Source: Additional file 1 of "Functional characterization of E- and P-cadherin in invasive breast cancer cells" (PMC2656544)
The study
The authors stably transfect the human invasive breast cancer line MDA-MB-231 ("231"), which lacks classical cadherins, with dexamethasone-inducible E-cadherin or P-cadherin, or with the empty vector, and compare shape, adhesion, migration, invasion and gene expression.

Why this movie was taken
It is the control in a set of three wound healing films; the other two show the E-cadherin and P-cadherin cells. The cells here, labelled "231_Control", carry the empty vector. In this assay cells were grown with 10 nM dexamethasone for 48 h to confluence, then the monolayer was scratched with a 20 µl pipette tip. Filming was by videomicroscopy on a confocal microscope; the image is a single greyscale view with no fluorescent marker. The green dashed lines on the first frame are drawn on, apparently to mark the two wound edges. The printed clock runs from 0 to about 47,744 s (about 13.3 h), shown in Ks or s. No scale bar is visible in the frames supplied.

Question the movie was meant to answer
How do control cells behave at a scratch wound over time, and in what manner, if any, do they enter the cell-free area?

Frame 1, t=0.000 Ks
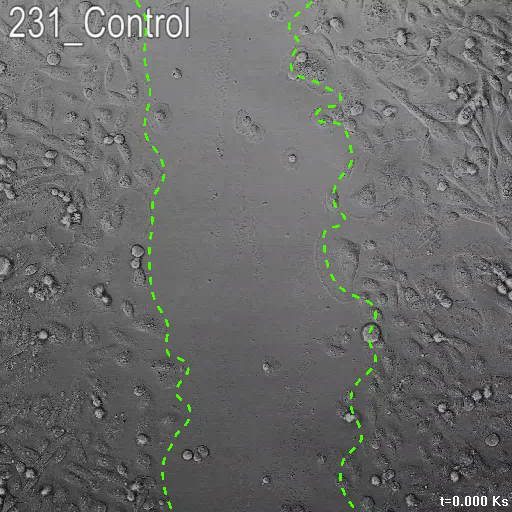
MDA-MB-231 cells are mesenchymal-like breast cancer cells. Without E- or P-cadherin, they lack the classical cadherin junctions that, through catenins, couple actin between neighbours and let an epithelial sheet advance as a unit. Each cell moves by pushing out an actin-driven lamellipodium, gripping the matrix through integrins and pulling in its rear by myosin contraction. These cells carry only the empty vector, so dexamethasone induces no cadherin, and the film sets the baseline: given free space, do they enter it singly or as a front?

At the start the scratch has opened a wide lane between two crowded populations. Bordering cells are individually outlined and give the wound ragged margins, and spindle-shaped cells lie among flatter ones on one side, as expected of weakly cohesive cells. Some edge cells are already spread: one very large cell holds a broad, thin lamella over the bare substrate, beyond the drawn edge. A few isolated cells in the lane also have flat skirts, so they are attached, probably survivors of the scratch or cells that resettled; they must not be counted later as migrants. Round, refractile cells could be dividing, dying or loosely attached. One frame cannot show movement, so closure has yet to be tested.

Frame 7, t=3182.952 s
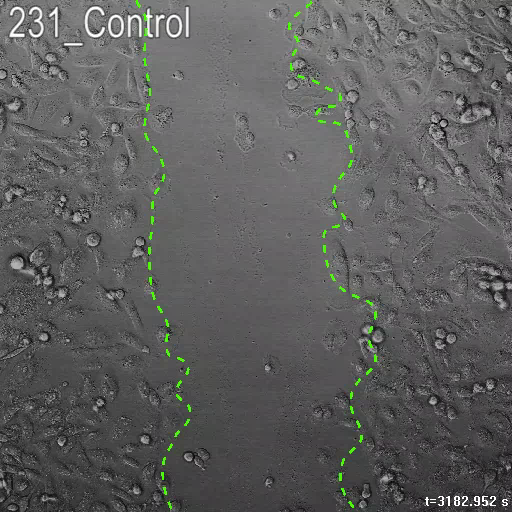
The control cells are moving actively, but as individuals, and much of that motion does not yet point into the wound. Over about 53 minutes, cells within both crowded populations changed shape and swapped neighbours, while the margins stayed close to the drawn lines and the lane stayed open. Frequent neighbour exchange fits weak cell-cell adhesion: no stable junctions transmit one cell's pull to the next.

Edge cells differ in what they do. On the margin with the large spread cell, a bright rounded cell farther along became two rounded bodies within about 11 minutes; over the next 11 minutes they shifted more than a cell width into the lane, then flattened there side by side. This was probably a division whose loosely attached daughters resettled, since the jump outpaces the crawling seen here, though two stacked cells are possible. Beside the large cell, another round border cell also became two. Near the opposite end of that margin, a cell extends a flat protrusion past the line. The large cell narrowed, and its broad lamella is mostly no longer evident, probably retracted as adhesions turned over, though loss of contrast could hide a thin sheet. The isolated cells in mid-lane have scarcely moved, so attachment to bare substrate alone does not ensure fast migration.

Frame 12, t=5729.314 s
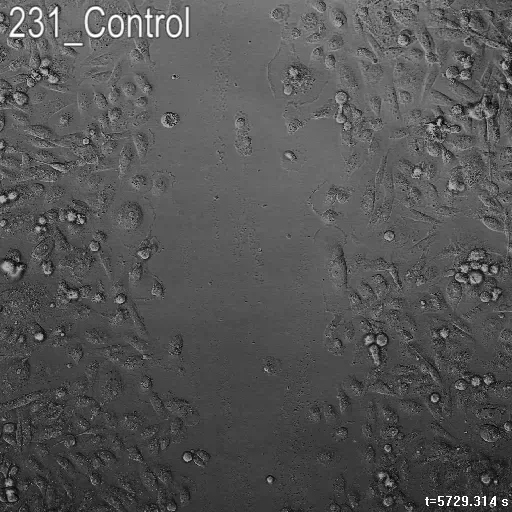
Some border cells are now polarising into the free space, pushing out broad, thin lamellae without pulling a sheet behind them. On the margin with the large spread cell, a granular cell near one end (the fan cell) enlarged its flat skirt into a wide fan, and farther along three small cells gathered behind a shared-looking lamella past the old edge. Probably Arp2/3-driven actin assembly, held by new integrin adhesions, outpaces retraction where no neighbour blocks it. Close contact need not mean firm adhesion, since these cells kept rearranging.

The large cell again shows a faint, curved lamella, so the earlier loss was either temporary or low contrast. This lamella now caps the end of the cell that points along the wound, so open space does not by itself aim it across the lane. The two cells that resettled in the lane have drawn slightly apart, and a border cell stretched up close beside them.

The opposite margin gained about as little: two border cells crept separately a little past the old edge, and a flat protruding cell there rounded up, perhaps for mitosis or because it is detaching or dying. Most mid-lane cells stayed put, and the wound remains wide open.

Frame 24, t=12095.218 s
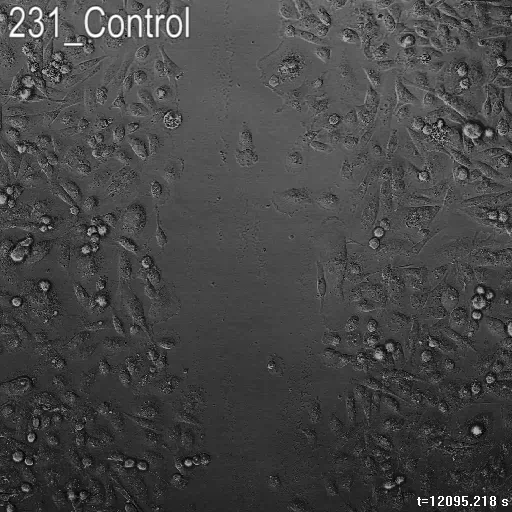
The control cells are invading mainly by outrunning their neighbours, leaving bare gaps instead of moving the margin as a front. Over about 106 minutes, the three cells behind the shared-looking lamella came apart. One rounded, let go and crept away along the edge. Of the other two, the leader moved more than its own length into the lane behind its lamella, so the lamella was probably its own, while the follower stayed near the old edge. Following could reflect weak contact or parallel migration; this view cannot tell. The fan cell also edged forward, its cell body following its lamella, as expected when rear contraction catches up with protrusion.

The large spread cell kept its lamella at its along-wound end and did not bring its body into the lane; instead a thin spindle cell slid along its open flank. The opposite margin gained mainly local flat protrusions, and the mid-lane cells hardly moved. Of the two cells that resettled early, one stayed nearly in place, while a separate small border cell crept past them into the lane.

Behind the active margin, a cell stayed round, then was replaced by smaller adjacent round cells, probably a completed mitosis. Division adds cells there, but the advance seen here comes from migration.

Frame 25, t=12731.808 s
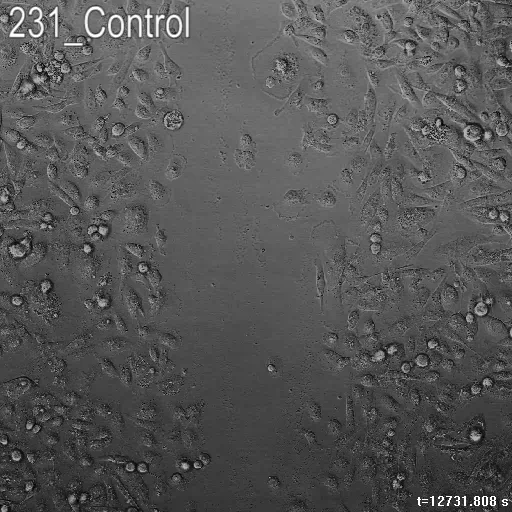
The wound-edge cells are cycling between protrusion and retraction on a scale of minutes, so little new ground is gained. In about 11 minutes, the fan cell pushed its thin lamella slightly farther into the lane while its granular body hardly moved, and a neighbour beside it drew out a narrow process toward the open space. Farther along, a granular border cell between the fan cell and the pair showed a lamella at its front. The leader of the pair instead became more compact, its front partly withdrawn and its body almost stationary. Its follower stayed separate, so neither cell visibly drove the other.

On the opposite margin, one border cell spread locally while a spindle cell shortened its process. This lack of coordination fits cells that each regulate their own actin, contraction and adhesion turnover.

An isolated lane cell lost most of its visible skirt. Deep in the crowd, a round cell enlarged, perhaps entering mitosis; its fate is unresolved.

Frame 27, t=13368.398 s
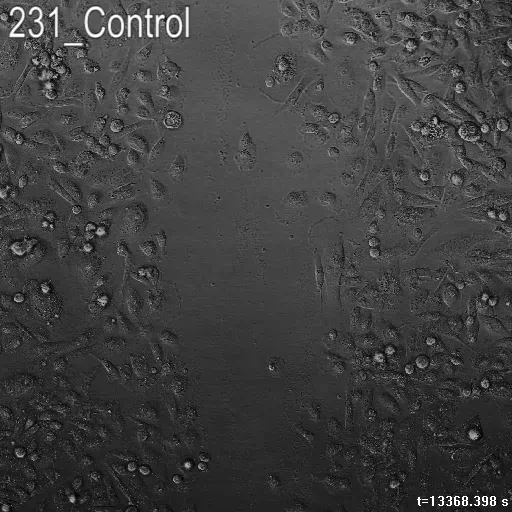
The control cells are still reshaping individually faster than they gain ground. Over about 11 minutes, cells of the opposite margin became more polarised: one drew its flat rim into a taller, tapered body, and another narrowed beside the large round cell, both nearly in place. Behind them, a small cell apparently slipped forward between its neighbours. Probably contraction pulls in the lamella while adhesions still hold the cell, with no stable junctions to carry that pull along the edge.

Across the lane, the neighbour of the fan cell has stretched into a spindle. Only parts of the fan cell's lamellar outline remain visible, so retraction cannot be told from lost contrast. The granular border cells beyond them have become compact bodies, whereas beyond the leader pair the large spread cell's rounded lamella edged on along the wound. The pair barely moved.

The isolated lane cell regained a flat skirt, so its earlier loss was reversible. The enlarged deep cell remains round and undivided.

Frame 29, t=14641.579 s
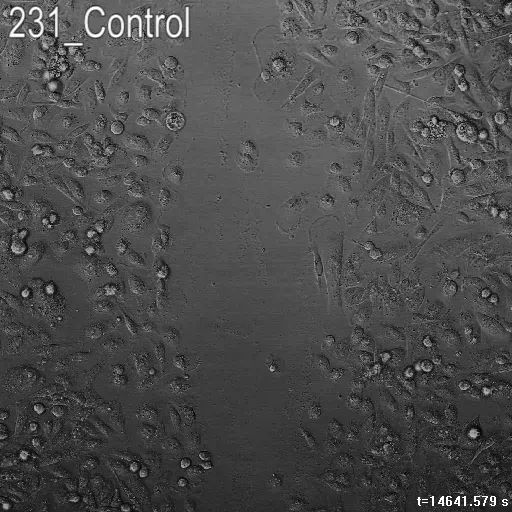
The control cells are still moving individually, and protrusion still outpaces net advance. Over about 21 minutes, the fan cell kept a broad, lobed lamella toward the lane while its body crept only slightly forward. Its rim is now nearly continuous, so much of the earlier apparent loss was probably contrast, although some extension cannot be excluded. Beyond the leader pair, the large spread cell has become elongated along the wound edge, with its wide lamella as a cap at one end; without a directional neighbour contact, free space alone may not aim every protrusion across the gap. The leader kept its lamella, while its follower became compact.

On the opposite margin, tapered cells became rounder, and a spread cell gathered into a compact body nearer the lane, as expected when contraction follows protrusion. Farther along, another border cell pushed out a small flat lamella. The mid-lane object rounded into two touching lobes almost in place; it has shown two bodies since the start, so this is reshaping of an attached pair and not a division. The lane remains wide open.

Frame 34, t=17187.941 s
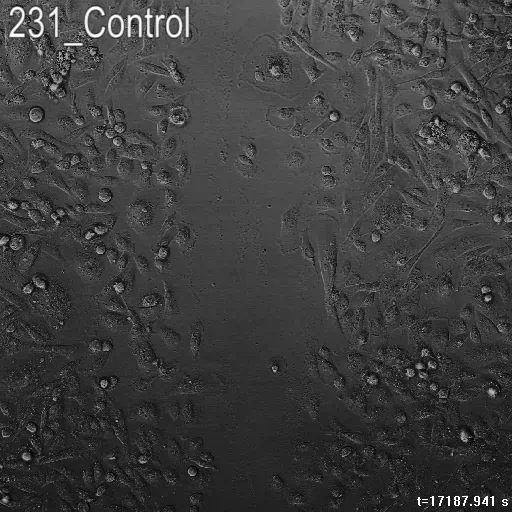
The opposite margin is now gaining ground as fast as the other, and its cells enter one at a time. Over about 42 minutes, a border cell there left its neighbours and now stands elongated in the lane with bare substrate behind it. Farther along, one of two touching edge cells parted from its partner, rounded slightly, then fanned a lamella into the free space. Such easy separation fits contacts too weak to resist each cell's own traction, which probably pulls neighbours apart instead of drawing them along.

Across the lane, the fan cell pushed its lamella farther out while its body lagged, and a neighbour beside it now holds its own fan over bare substrate. The leader moved mostly along the edge, so its motion is not strictly wound-directed. The spindle on the large spread cell's flank also travelled along the edge, toward the leader.

Behind the opposite margin, a smooth round cell gave way within about 11 minutes to smaller touching ones, probably a division; other cells have newly rounded. The mid-lane pair's two bodies are now more distinct but hardly displaced.

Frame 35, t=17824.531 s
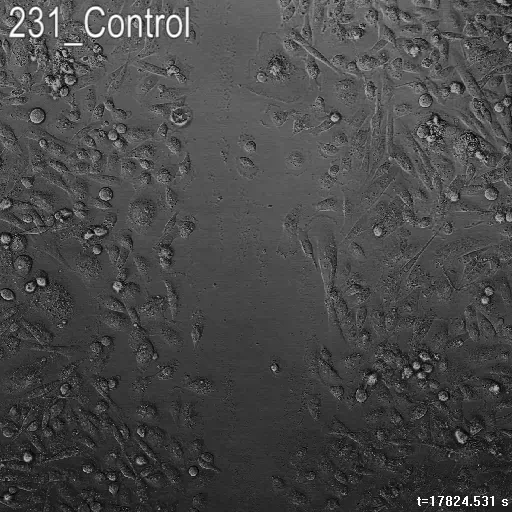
The control cells keep converting protrusion into small solitary steps, and over these 11 minutes retraction dominates at several points of both margins. On the opposite margin, the cell that had fanned a lamella into the lane drew most of it back around a compact body, so that protrusion did not become a lasting advance. Farther along, a border cell stretched into a spindle and its body moved into the free space, while the cell already standing in the lane tapered to a tail, hardly displaced. Each cell probably sets its own balance of actin assembly, adhesion and myosin pull.

Across the lane, the fan cell's leading outline has partly pulled in and its neighbour's fan is smaller, although faint rims limit certainty.

The mid-lane pair's bodies have now parted, leaving a visible gap, so even touching cells did not stay attached. The large round cell on the opposite margin reorganised its interior within an intact rim; dying and engulfing another cell are both possible.

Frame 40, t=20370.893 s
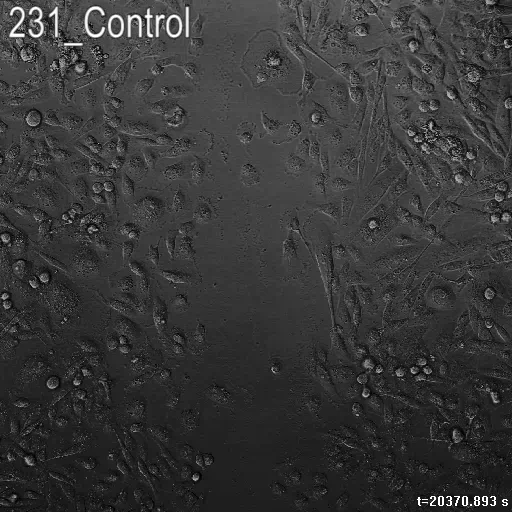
The control cells have resumed net invasion by individual cells on both sides, and retraction has proved temporary. Over about 42 minutes, two separate cells on the opposite margin crept further into the lane, one trailing behind a renewed lamella. Another border cell there pushed out a fan, while the cell already standing in the lane hardly moved. Probably each cell advances when its new adhesions hold long enough for contraction to bring the body forward.

Across the lane, the fan cell's lamella again reaches well outward while its body stays put. Beside it, a neighbour polarised into a crescent and moved out. The spindle that had travelled along the large spread cell's open flank has caught up with the leader, stretching a long, thin tail behind it, while the leader turned its lamella along the wound and is moving off that way. The former follower has stayed near its place at the edge, so following was brief. The mid-lane pair moved farther apart.

Within each crowd, a smooth round cell gave way to two smaller touching ones, probably divisions. The large reorganising round cell became lobed and lost its smooth rim; its fate remains unclear.

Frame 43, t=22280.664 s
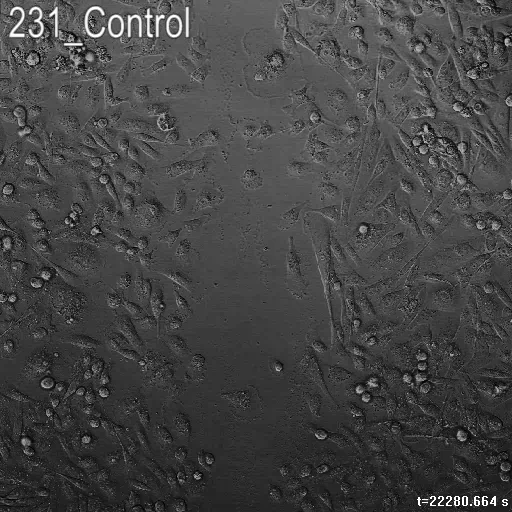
Two-step invasion is now visible in single control cells: a lamella goes ahead and the body catches up. On the opposite margin over about 32 minutes, one cell brought its granular body forward behind a faint lamella already over bare substrate. Farther along, a cell standing in the lane crept on with a broad front and tapered rear. Probably the front adhesions held while myosin drew up the back.

Across the lane, the fan cell barely moved. The crescent-shaped neighbour beyond it seems to have crossed to an isolated mid-lane cell and now lies against it. Such meetings narrow the open space locally without any advancing sheet, and whether they last is untested. The travelling spindle's long tail thinned and is no longer seen attached; it probably retracted or detached, freeing the body, which then spread. The leader beside it elongated and crept along the edge, away from it, so wound direction still guides only some cells.

Deep behind the opposite margin, a smooth round cell became two joined bodies, probably a division.

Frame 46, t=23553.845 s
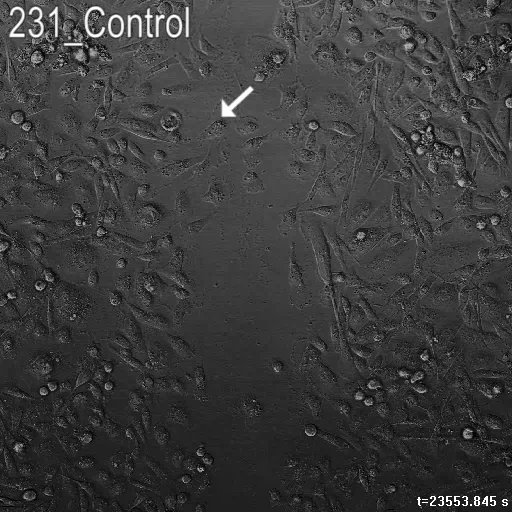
The control cells are beginning to cross the gap singly, and one migrant from the opposite margin now almost meets the cells in the lane. Over about 21 minutes the border cell beside the added arrow moved its granular body forward and became more compact over a thin rear extension, with open substrate behind it. Its neighbour did not follow as a sheet: a slender spindle with a curved process became distinct beside it, either an emerging second cell or a long protrusion.

Farther along, the lane cell with a tapered rear lost its tail as its body shifted forward. Probably myosin contraction released the rear adhesions, completing the step.

Across the lane, the fan cell's body hardly moved. The crescent-shaped migrant and the mid-lane cell it met are no longer aligned end to end but remain close, so contact did not fix their arrangement.

The lobed round cell regained a smooth rim around granular contents; engulfment or death remains possible. Most of the wound is still open.

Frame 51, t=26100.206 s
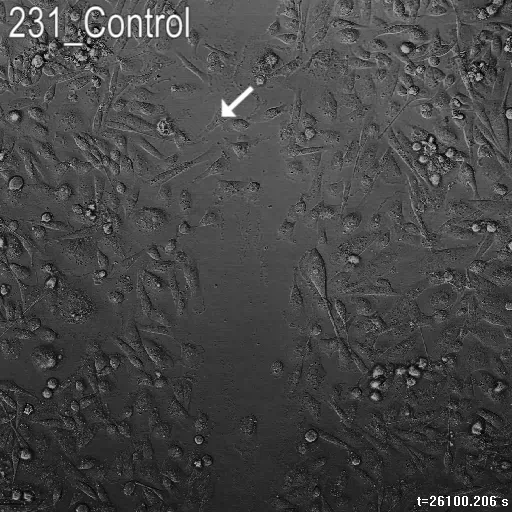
The control cells are now narrowing the gap unevenly, as single migrants meet cells already in the lane while other stretches stay bare. Over about 42 minutes, a granular migrant from the opposite margin steadily approached a lane cell and now abuts it, with bare substrate still on either side of the two. Earlier partners parted, so this contact need not become a junction.

The migrant beside the arrow did not hold its thick form: its granular body gave way to a thin, faint one, either spread flat or partly withdrawn. Behind it, a cell stretched into a long spindle angled toward the lane.

Across the wound, the large spread cell, by now very long, drew in the end that had carried its lamella and swelled into a club, while its slender tail stayed in place. Probably adhesions released at that end while the tail stayed anchored, so myosin pull moved the cell body back along the edge without carrying it across. A spread lane cell farther along crept along the wound, not across it.

The reorganising round cell shrank to a granular body, making death more likely.

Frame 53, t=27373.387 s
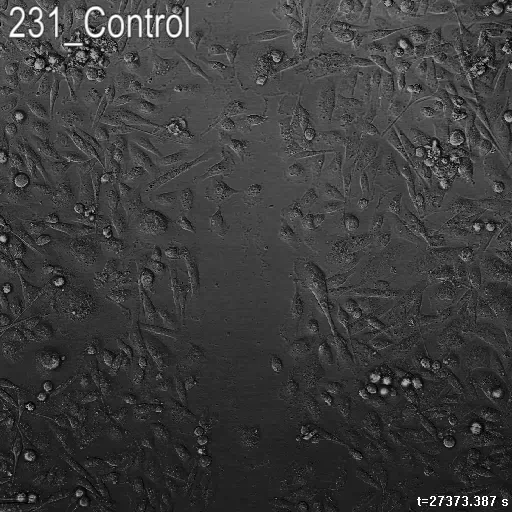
Single control cells are finishing steps begun earlier, and they part as readily as they meet. Over about 21 minutes, the faint migrant from the opposite margin regained a thick granular body farther into the lane, trailing a long thin rear. Its earlier fading is therefore better read as flat spreading than as lost ground; probably the new front adhesions held while myosin drew the body up.

Farther along, a border cell tethered to a rounded neighbour by a thin tail lost that link within about 11 minutes and became compact in the lane, while the neighbour reshaped separately behind it. The migrant that abutted a lane cell has pulled away, leaving only a narrow process toward it. Such brief contact is what weakly adhesive cells should show.

Across the lane, a large flat edge cell drew into an elongated form lying across the margin, and the club-shaped large cell hardly moved. Beside the lane there, a smooth round cell became an irregular, lobed cluster; division and death are both possible. The gap stays largely open.

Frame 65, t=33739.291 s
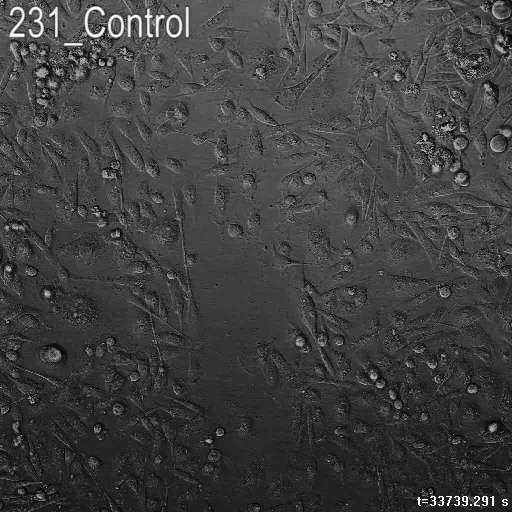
The control cells are now bridging one stretch of the wound as scattered individuals, while the neighbouring stretch stays almost bare. Over about 106 minutes, spindle, oval and rounded cells came to lie across the lane at the end where migrants had already met, with substrate still showing between many of them. This patchiness fits weak adhesion: a cell that crosses does not tow its neighbours.

Beside that stretch, a large elongated edge cell developed a broad, concave-sided lamella facing the lane and a narrowed rear, so probably protrusion at one end and contraction at the other polarised it. Farther along, granular cells spread past the same margin behind a faint lamella. By contrast, a very long spindle formed along the opposite margin, parallel to the wound.

The club-shaped large cell persists: its swollen head flattened to a thin sheet midway through, and its nucleus slid back along the edge, leaving a wedge-shaped body that did not enter the lane. Near it, two smooth round cells each became two smaller bodies, probably divisions adding cells at that margin. One lane cell is now smooth and round, perhaps entering mitosis. Refractile clusters in the crowd reshuffled, probably loose or dying cells, adding nothing to closure.

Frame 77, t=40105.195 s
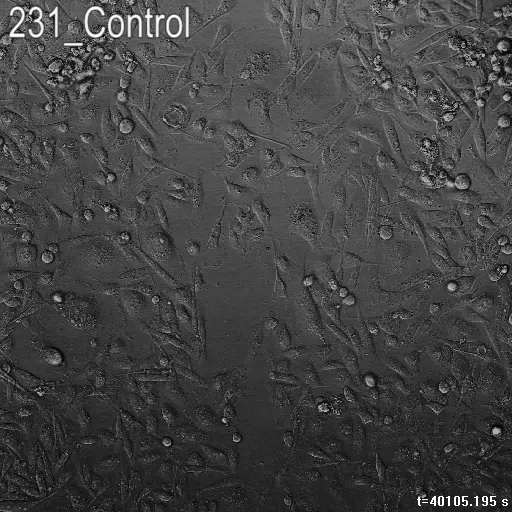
The control cells are now closing the wound by accumulating separate migrants from both sides, and the once almost bare stretch has narrowed too. Over about 106 minutes, a granular cell from the large spread cell's side crossed the lane behind a broad lamella, trailing a thin rear that touched a cell behind it for a time, and reached cells of the opposite margin. The second cell did not follow it over. Farther from the bridge, cells of both margins spread toward each other, leaving a thin strip of bare substrate. The bridged end also extended. Gaps persist between many cells, so closure still looks like filling by individuals, each probably gaining ground through its own traction and adhesion turnover.

Between these regions, the gap remains widest. The very long spindle on the opposite margin was replaced by shorter, slender cells, still aligned along the edge but closer to the lane, so elongation alone does not carry a cell across.

The smooth round lane cell stayed round for about 40 minutes, split between two frames into two touching bodies of similar size, then respread: division adds cells inside the lane itself. A round cell resting on the large cell's edge split about then too, its halves briefly joined by a narrow bridge.

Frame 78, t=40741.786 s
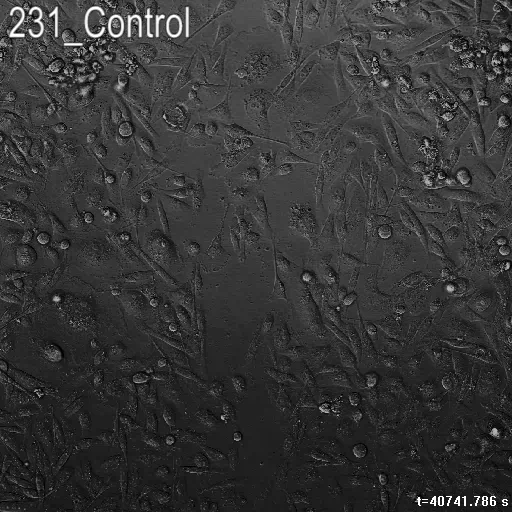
The control cells are now extending the bridged stretch toward the widest part of the gap by moving along the lane as well as across it. Over about 11 minutes, a spindle cell at the bridge's open end shifted its body toward the bare area and widened into a fan, still trailing a thin process. Granular cells beside it became more slender and elongated the same way. Probably lamellae extend wherever the substrate is free, so the direction follows local space, not only the original wound axis. The bodies remain separately outlined, without a shared front.

Advance is still uneven. Beyond the gap, where the crossing migrant had met cells of the opposite margin, the spread granular forms gave way to two compact, rounded bodies, one of them at the lane's edge, probably as contraction followed protrusion. The ground they had covered is partly bare again.

Within the crowd on the large cell's side, well behind the wound edge, a large smooth round cell appeared where only flatter cells were evident. Such fast rounding suggests entry into mitosis, though detachment is possible and no division is visible yet.

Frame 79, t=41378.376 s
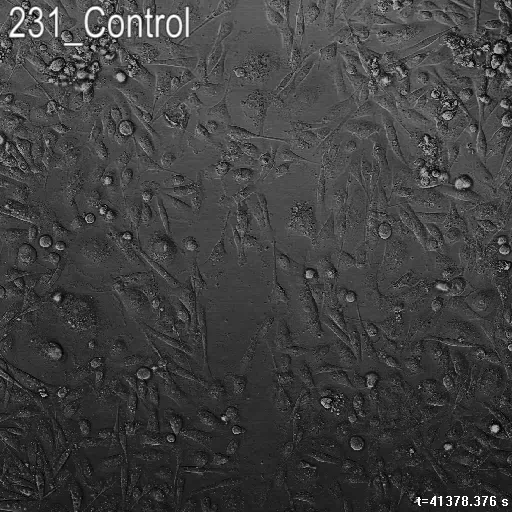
The control cells gained little ground over these 11 minutes, and most of the change is individual reshaping. The clearest move into free space is at the far end of the widest gap: a slender cell from the large cell's side lengthened diagonally across the lane, close to where the earlier migrant crossed, so its thin end now nearly reaches the compact cell there. Its formerly rounded rear flattened into the same long body. Probably adhesions at the advancing tip held while the body stretched, as its neighbours stayed back. At the bridge's open end, the fan-shaped cell and the slender granular cells kept their positions, so that extension has paused, not reversed.

Behind that margin, a broad cell with an arched rim drew into a crescent with pointed ends, as expected when contraction dominates between remaining anchors. The large smooth round cells in that crowd stayed round without dividing; one is slightly elongated with a line across its middle, which could be aligned chromosomes, though contrast alone cannot show this. Within the opposite crowd, an oval cell became smooth and round, perhaps entering mitosis.

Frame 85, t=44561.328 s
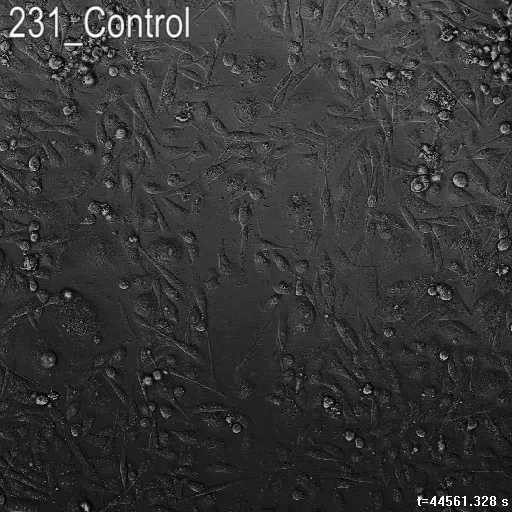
The control cells are closing the gap unevenly while several dividing cells add numbers behind the edges. Over about 53 minutes, separate oval and tapered cells gathered at the bridge's open end, pushing that end a little farther along the lane. The diagonal cell's part nearest its own side thinned to a fine process, while its leading end stayed granular and broader near the opposite margin, so its cytoplasm probably moved forward and left a trailing tail. A compact body that appeared near its starting point is probably a neighbour, though a retracted part of the diagonal cell cannot be excluded. The strip beyond stays bare.

At the edge on that side, the large spread cell lost its slender tail and drew up into a thick dome. In the crowd behind it, both large smooth round cells became paired smaller bodies, which supports mitosis and makes the earlier line more plausibly aligned chromosomes. The newly rounded cell in the opposite crowd did likewise within about 32 minutes, as did another there, and some products then flattened. By contrast, an oval cell deep in that crowd turned coarse and knobbly and did not recover, more like death.

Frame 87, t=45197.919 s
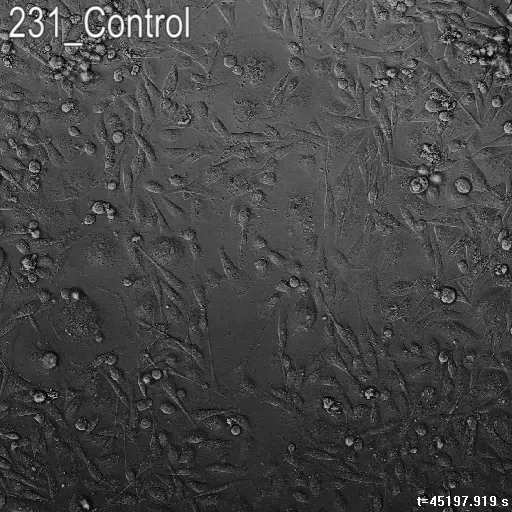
The control cells are still advancing by separate protrusions, with little net closure in these 11 minutes. At the bridge's open end, a tapered cell spread a broad, granular lamella into the remaining bare area, while two neighbours nearby became more compact. Probably each cell sets its own balance of actin-driven spreading and myosin contraction; no shared front formed. Across the lane, the diagonal cell keeps a broader granular end near the opposite margin and a fine process stretched back to its own side, so some rear adhesion probably still holds. The compact body near its starting point pushed out a lamella of its own, which favours a separate cell. The widest gap and the strip beyond it remain open.

Other changes lie behind the edges. In the crowd on the large cell's side, one of two paired round bodies lost its rounded form, consistent with a daughter respreading, while a separate rounded cell became coarse and lobed, more suggestive of death. Another cell there swelled into a smooth sphere, perhaps entering mitosis, though no division is visible.

